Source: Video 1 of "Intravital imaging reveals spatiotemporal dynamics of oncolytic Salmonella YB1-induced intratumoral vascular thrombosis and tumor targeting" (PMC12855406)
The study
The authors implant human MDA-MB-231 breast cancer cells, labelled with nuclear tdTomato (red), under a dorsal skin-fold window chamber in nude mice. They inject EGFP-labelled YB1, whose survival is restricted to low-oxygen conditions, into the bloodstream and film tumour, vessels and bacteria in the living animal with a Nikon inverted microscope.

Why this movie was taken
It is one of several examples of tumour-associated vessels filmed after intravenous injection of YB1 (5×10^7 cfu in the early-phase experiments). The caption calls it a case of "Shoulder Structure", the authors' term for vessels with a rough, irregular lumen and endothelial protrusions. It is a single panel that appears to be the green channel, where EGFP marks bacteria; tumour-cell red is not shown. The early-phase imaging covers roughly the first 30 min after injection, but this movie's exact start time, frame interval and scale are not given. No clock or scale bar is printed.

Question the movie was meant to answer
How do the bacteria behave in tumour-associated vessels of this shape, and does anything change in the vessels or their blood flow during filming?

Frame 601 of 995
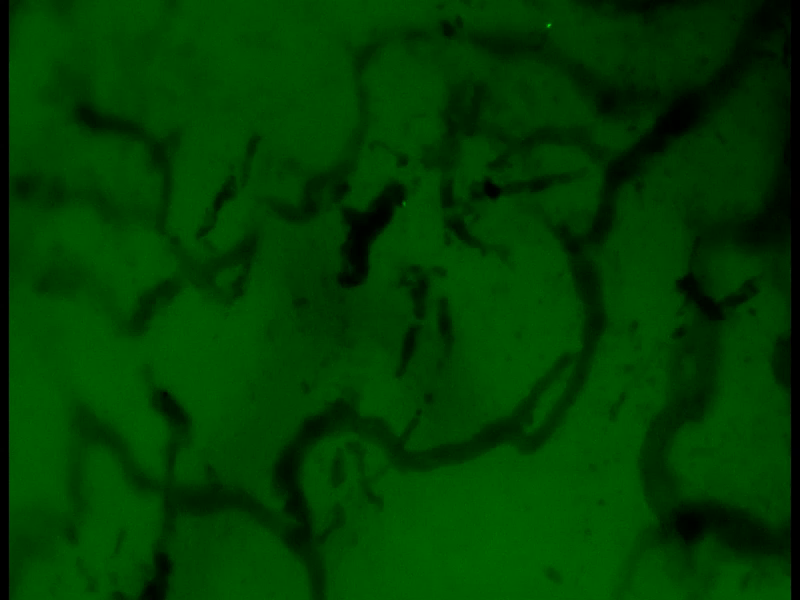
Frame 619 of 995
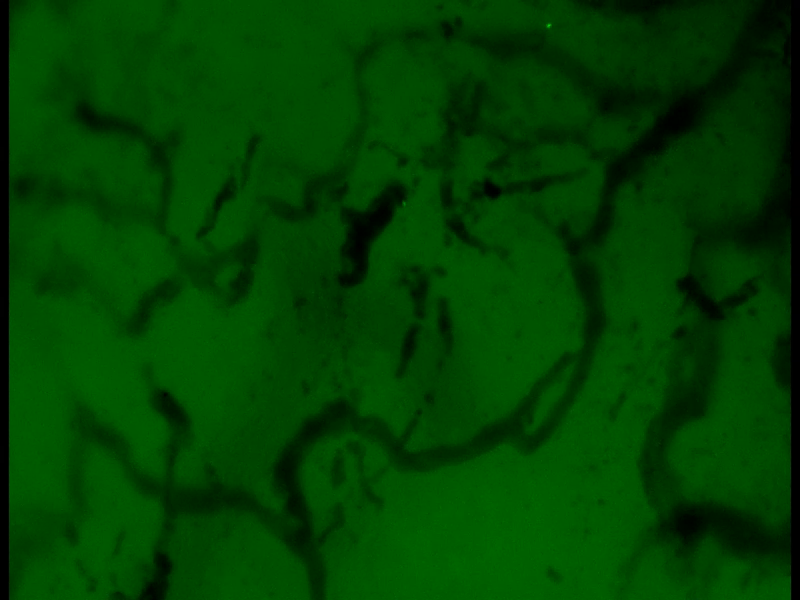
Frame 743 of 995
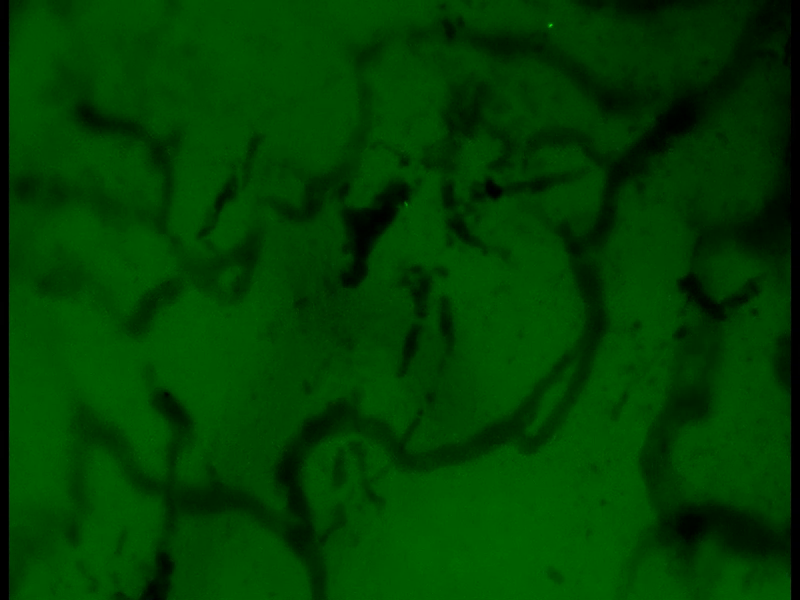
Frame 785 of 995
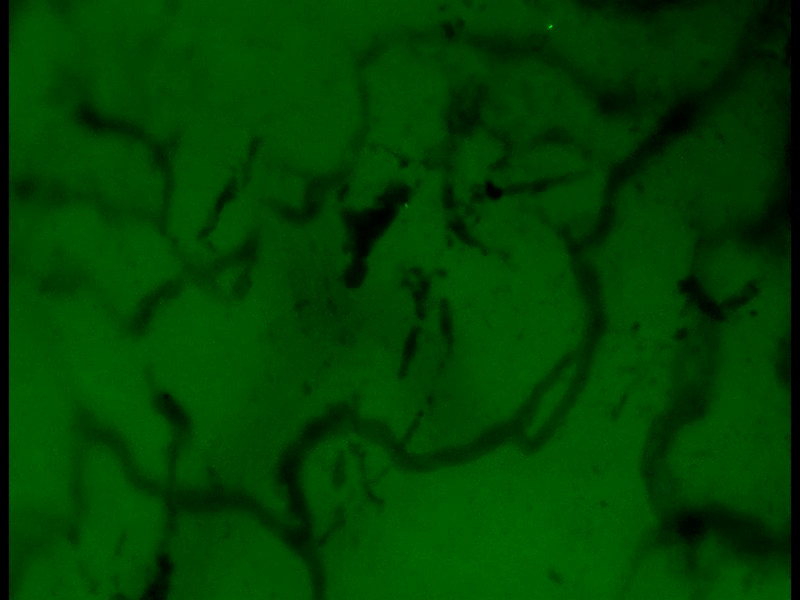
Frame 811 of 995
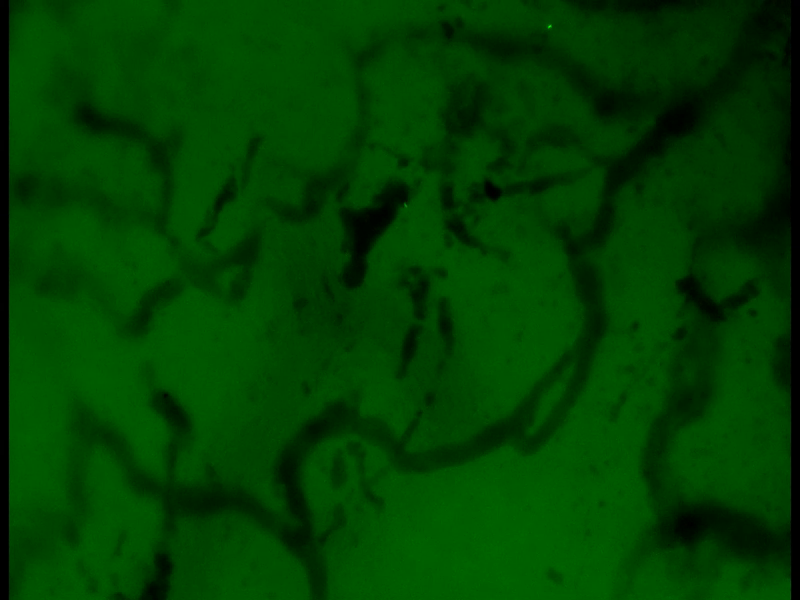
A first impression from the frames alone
The plug becomes wider than the original blood column and grows a side horn. Seen: the early column at this site is a narrow irregular strip. By about 518 to 546 a short left spur is present. From about 658 the mass is a wedge, clearly broader at the top than the early column, and by 938 to 995 its upper-left horn extends farther. Inference: packed cells staying inside an unchanged lumen should not exceed the earlier outline. Red cells may be entering side pockets or a sprout base that held plasma before, the wall may be ballooning above the obstruction, or red cells may be leaking into perivascular tissue. This last option weakens my earlier statement that no spill is evident. Side pockets would fit the authors' irregular lumen with protrusions.

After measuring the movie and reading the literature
Blocked tumour vessel widens at its upper right
In one filmed tumour vessel, the dark mass of blood that forms when flow fails becomes wider than the original stream, but at its upper right, where it joins a dark pocket that was already growing, while the upper-left "horn" is mostly an older side branch going dark again.

This concerns one vessel in one movie, and its wall is not labelled. Leakage, ballooning, clotting and bacterial cause therefore cannot be tested here.

The first reader saw a packed mass become wider than the original blood column and grow an upper-left horn. The widening is real; its site, timing and the meaning of the horn need correcting.

Width at half the local depth at y=225 rises from 30-35 px over frames 47-397 to 46 px at frame 987, with no widening trend in three control widths. Lower down, at y=260, the mass narrows. Strong darkening explains over half of the gain seen with a fixed threshold, but 351-440 px survive a 2-3-fold darkening test. The largest remaining pieces are at the upper-right tip and right flank; the left edge at y=225 hardly moves. Growth is nearly over by frame 660, so it mostly precedes or opens the reader's window.

Much of the change is two bodies joining. A separate dark pocket at the upper right advances from about frame 100, before the flow disturbance at frames 440-500, speeds up during it and almost stops after 650. A bacterium-like particle stays at its edge.

The horn meets the reader's own refutation criterion. Its path was moderately dark at the start, cleared, and darkened again after about frame 850. The simplest reading is an existing side branch refilling.

Flow fits packing: features below travel up into the mass at falling speed, the lower column clears, and optical density in the mass about doubles. That these are red cells packing is inferred.

Whether the right side expands or fills an unseen lumen is open. Early tissue there was not dark, but an emptied known lumen is nearly invisible too. Of three nearby marks with usable tracks, one, at the tip, moved 13 px outward and two moved hardly at all. I favour some true expansion at the tip with filling elsewhere, at about 50%; pure filling stands at about 35%.

The full pattern repeats in none of five other movies. Video 2 shows modest widening with darkening; normal vessels in Video 4 show no widening; three movies were only viewed.

The paper describes thrombosis. Its Supplementary Figure 1 shows this sequence over 69 s with wedge and horn visible but unmeasured. Leschner and colleagues report tumour haemorrhage after Salmonella over hours; a link is conjecture. Endothelial and plasma labels with z-stacks, and a bacteria-free control, would decide.

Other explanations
1. Everything is red cells filling branches or pockets that already existed and held plasma (about 35%). For: the horn did this; emptied lumen is almost invisible; 2 of 3 usable nearby marks did not move; the front sped up during the flow disturbance. Against: the displaced mark at the tip and the slow front.
2. Darkening, blur or saturation inflating the outline: about 5% as the whole cause, but a large part of the fixed-threshold gain. Against as whole: half-depth width grows, one-sidedly.
3. Drift, focus change or bulk tissue movement (about 3%). Against: stable patches and control vessels.
4. Mainly the existing mass sliding upward (about 7%). For: the lower end narrows and retreats. Against: dark area and summed OD increase up to frames 567-667, and the pocket grows before flow fails.
5. Within the best explanation, leakage versus ballooning is not separable without an endothelial label. The halt after about frame 650 is compatible with either.

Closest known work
Nearest opened: PMC12855406 (source): same vessel, reported as thrombosis, with the shape change visible in Supplementary Figure 1. Left as new: the measured one-sided widening, the pocket's growth before flow fails, and the horn being an earlier dark branch.
PMC2724709 (opened): Salmonella in CT26 tumours is followed by haemorrhage with TNF-alpha, by hemoglobin content and histology at about 2-15 h. Same: Salmonella and blood accumulating in tumour. Different: hours, no single-vessel imaging; leakage is unproven here.
PMC10519276 (search opening only): packed red cells engorge kidney medullary vessels after ischaemia, with extravasation in the title. Different organ and cause.
PMC5818000 (search opening only): red-cell extravasation in embryonic venous remodelling. Different setting.
Seven searches found no closer match; this is not proof of absence.

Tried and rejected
Drift and focus change. Darkening alone, tested by half-depth widths and scaled early OD. The left shoulder as growth site. The horn as a new sprout: its path was dark at the start. Video 2 as a full repeat: most of its new thresholded area is darkening.
Not used: many automatic dot tracks near moving blood were unreliable; mark B's track converged on mark A's position late, and patch matching around (408,195) and (406,190) scored only 0.74 and disagreed with mark A; a mark at (422,166) shifted 3.5 px but was not checked by eye; patch (400,250) probably followed the mass. The first front position (frame 17) is a thresholding outlier. The first patch-displacement script failed and was rerun.

